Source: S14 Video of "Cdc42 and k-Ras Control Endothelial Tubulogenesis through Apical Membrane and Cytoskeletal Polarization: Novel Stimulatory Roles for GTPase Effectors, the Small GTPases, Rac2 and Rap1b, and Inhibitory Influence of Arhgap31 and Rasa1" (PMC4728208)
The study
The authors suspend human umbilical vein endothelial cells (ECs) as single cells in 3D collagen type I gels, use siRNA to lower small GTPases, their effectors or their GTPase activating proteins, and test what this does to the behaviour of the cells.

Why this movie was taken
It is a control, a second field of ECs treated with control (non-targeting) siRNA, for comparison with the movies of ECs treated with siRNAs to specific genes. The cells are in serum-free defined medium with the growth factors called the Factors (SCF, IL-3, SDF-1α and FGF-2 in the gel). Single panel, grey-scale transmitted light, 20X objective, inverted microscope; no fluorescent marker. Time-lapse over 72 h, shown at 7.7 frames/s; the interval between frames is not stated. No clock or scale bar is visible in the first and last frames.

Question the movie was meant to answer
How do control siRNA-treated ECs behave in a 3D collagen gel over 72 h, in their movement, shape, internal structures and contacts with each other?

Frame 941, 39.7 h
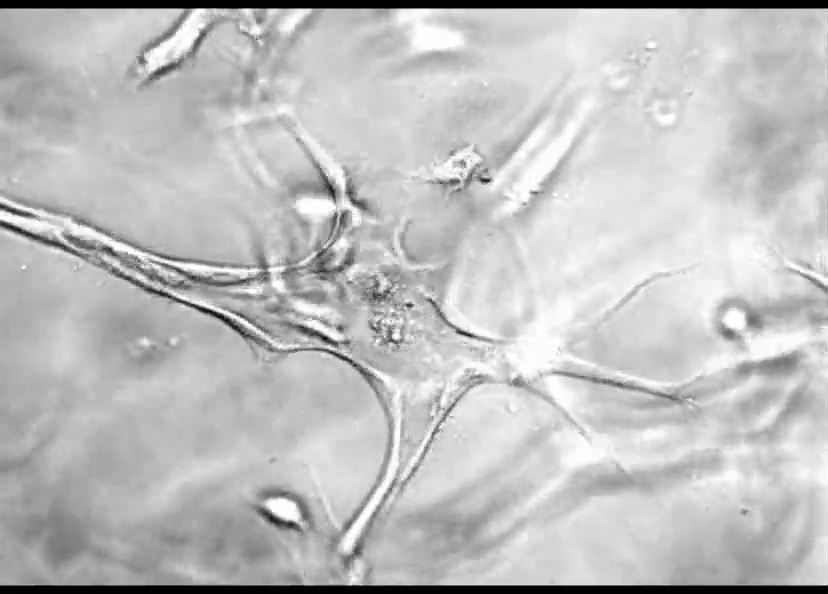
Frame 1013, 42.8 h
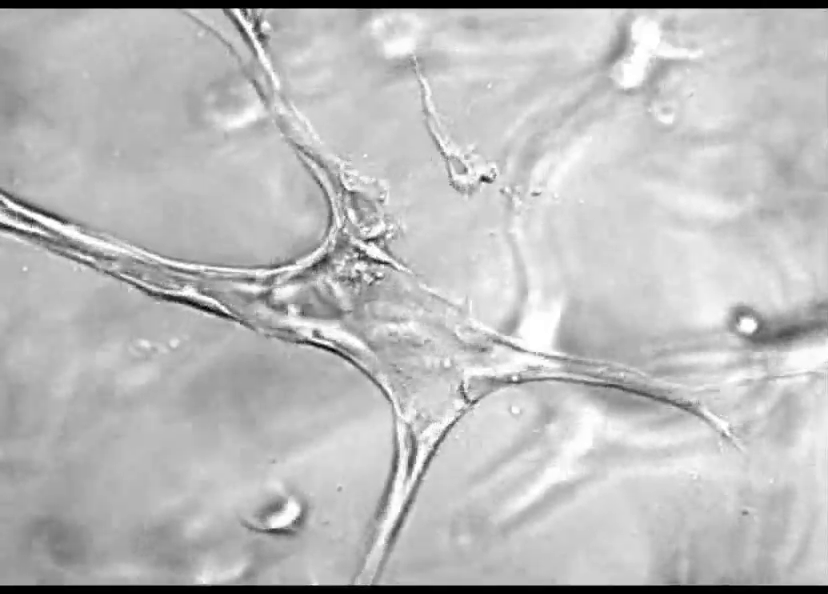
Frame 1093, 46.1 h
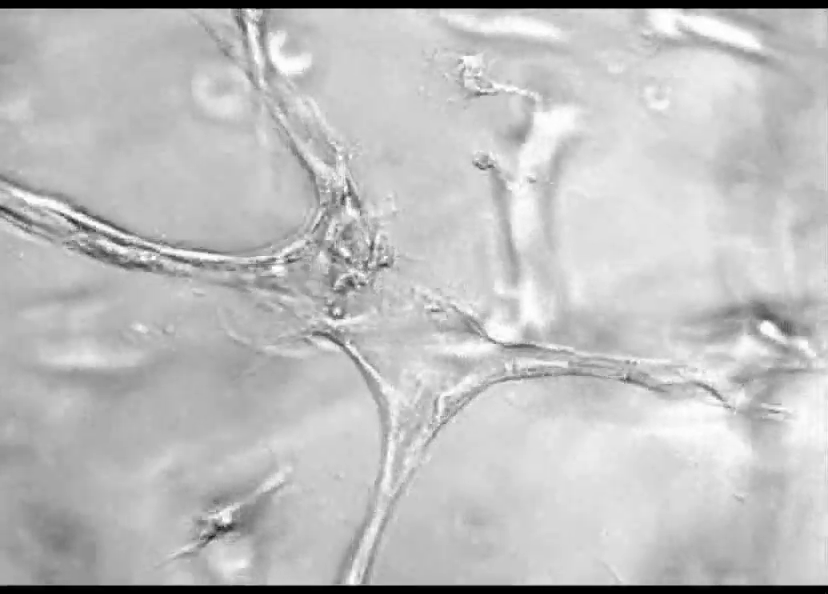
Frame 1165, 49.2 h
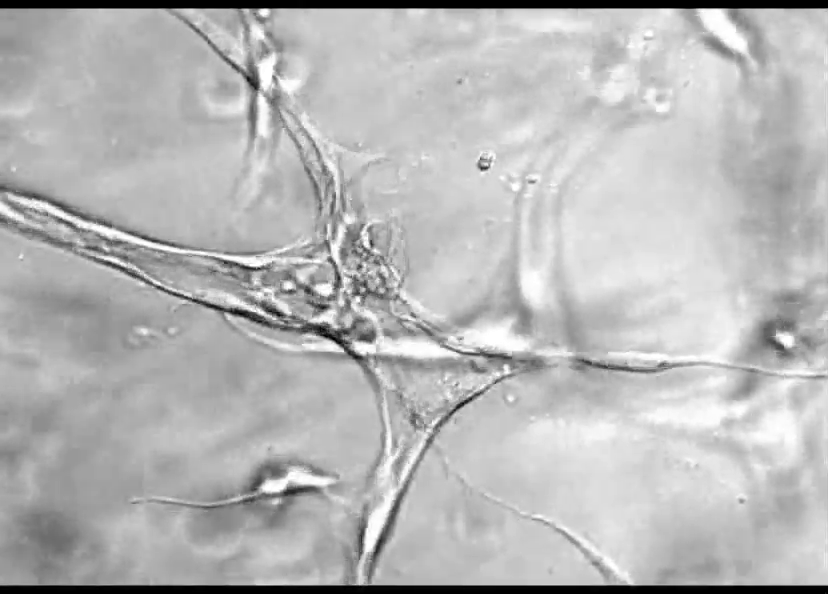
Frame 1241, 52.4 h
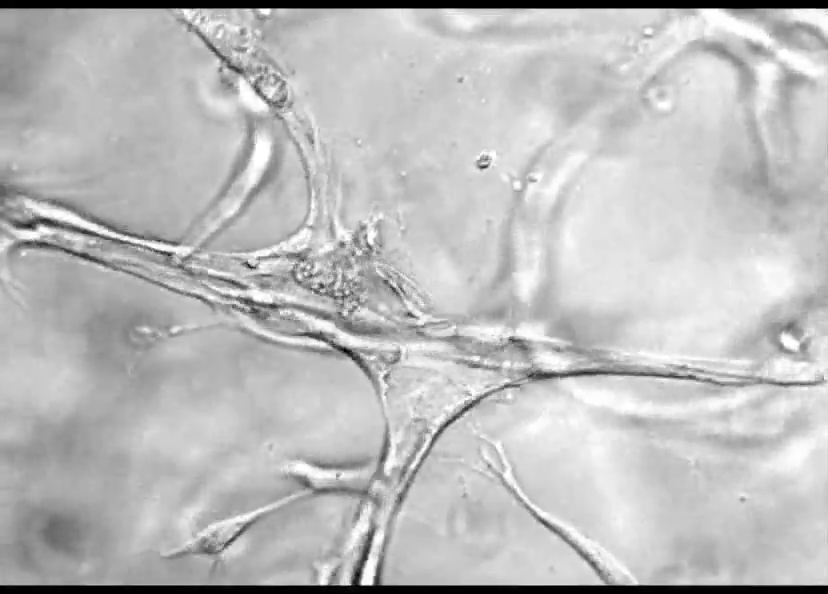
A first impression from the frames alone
A path outline precedes, outlasts and is reused by cells, then vanishes when the neighbouring cable tightens. Seen: a faint oval or curved outline lies above the right arm's base at about 39.7-41.1 h, before the bright body rises along that line from about 42 h and fills it by 46 h. The body thins or leaves by 49 h. The borders remain, a body occupies them again near 51-52 h, and they then stay as nearly parallel lines with no obvious body until about 64 h. They tilt slowly and disappear by 65.4 h, soon after the upper arm becomes a taut cable. Known: ECs using MT1-MMP leave tunnels in collagen that other cells can enter. Inference: this could be one matrix conduit used at least twice, then deformed or closed by tension. The closing would be the less expected part: tunnels erased by network pull, not only by new matrix.

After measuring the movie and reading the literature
Blurred cell strand lets go and retracts
A pair of blurred parallel lines, read as an empty tunnel in the collagen that was squeezed shut, is more likely a thin out-of-focus strand of living endothelial cells that let go at its lower end and was drawn up into a neighbouring cable within about 40 minutes, although one other path in the same movie kept faint lines after its bright cell body left.

What cannot be tested comes first: the movie has no membrane or matrix label and no z-stack, so a cell between the lines cannot be shown directly, and why the strand let go is unknown. This is one event in one movie.

Endothelial cells in collagen gels digest tunnels as they form tubes, and later cells may use them. The first reader saw blurred parallel lines above the hub's right arm, took them for such a tunnel lying empty, and proposed that a tightening cable closed it.

The lines are real. Along the straightened path their contrast is several times that of nearby gel from about 48 to 64.8 h, and bright bodies travel within them.

Two parts of the account do not hold. The outline does not clearly precede cells: blurred strands already cross this region at 35-37 h. And the lines do not simply tilt and fade. From frame 1528 their lower end leaves the hub and travels upward, 93 px in about 30 min, becomes a bright blunt body beneath the upper cable at 1546 and merges by 1552. Behind the tip, contrast falls to background. Nearby specks stay sharp (by eye), so refocusing is unlikely.

A tunnel squeezed by sideways pull should narrow. The outer lines keep their spacing, about 40 and 43 px at two heights with an SD of 1.5 px, to the end. Loss starts at the end farther from the cable, at least 2 h after the cable appears.

Does a vacated path stay visible? In 2 of 3 independent paths it did not: the in-focus right arm fell from 15.9 to 2.3 against a background of 1.5, and a blurred strand in control movie S1 fell from 24-30 to about 4, at background. The third speaks against me. When a bright body left the upper-right path of this movie at about frame 970, contrast fell from 19.6 to 6.9 but then stayed at 7-11 for 3-4 h, with faint paired lines. That may be a thin trailing process or a tunnel outline.

I conclude, at about 75%, that the lines are mainly a thin out-of-focus endothelial bridge and that their loss is detachment and withdrawal. A tunnel around the strand remains possible (17%); an empty tunnel closed by tension is unlikely (5%). The nearest paper opened, PMC9441561, describes tunnels and remodeling within them. The source paper does not report this event in the passages and figures viewed. Withdrawal of endothelial strands is ordinary, so nothing new is demonstrated. A membrane label with collagen reflection in z-stacks would settle it.

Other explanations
1. A collagen tunnel holding a thin cell throughout; the cell withdraws and the tunnel relaxes shut or becomes invisible. About 17%. For: the authors describe MT1-MMP tunnels in these gels, repeated use of one path, and faint lines left on the upper-right path. Against: nothing remains after the final withdrawal; no wall is ever seen separately.
2. An empty tunnel closed by pull of the neighbouring cable (first reader). About 5%. For: it follows the cable's formation; the upper-right path shows that lines can remain for hours after a bright body leaves. Against: a lag of 2 h or more; loss starts at the end away from the cable; a bright blunt end moves into the cable; spacing is steady until the end.
3. Focus change or the strand leaving the depth of view. About 3%. Against: specks and cables keep focus while one tip shortens.

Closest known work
PMC9441561 (opened, passages) is the nearest: a review of the same model; MT1-MMP makes tunnels, and ECs can then migrate and remodel in them without MT1-MMP. Same: repeated use of one path would fit. Differs: the passages read do not describe tunnels erased by tension or a strand withdrawal. Left as new: nothing that this movie demonstrates.
PMC6863948 (opened, passages): empty basement-membrane sleeves in rat cornea, mostly not reused; a different structure, in vivo and labelled.
PMC8484481, PMC11560913: search openings only; related topics.
The original tunnel paper was not found in the open collection. That endothelial processes detach and retract is established knowledge; I opened no paper measuring it in this gel.

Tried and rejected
Whole-patch phase correlation for drift was unreliable because cells cross the patch. Speck tracking for gel recoil was too weak (match 0.5-0.7). The automatic tip threshold failed from frame 1546 (it returned the search limit), so the end was read from contrast and by eye. Two S1 strips in a check were confounded by a cell body left on the path; they stayed at 5-10 and are not counted. The S1 lower-left path was remeasured on its distal, cell-free part in a check. My first claim that a vacated path is nearly invisible here was too wide and is narrowed to 2 of 3 paths.

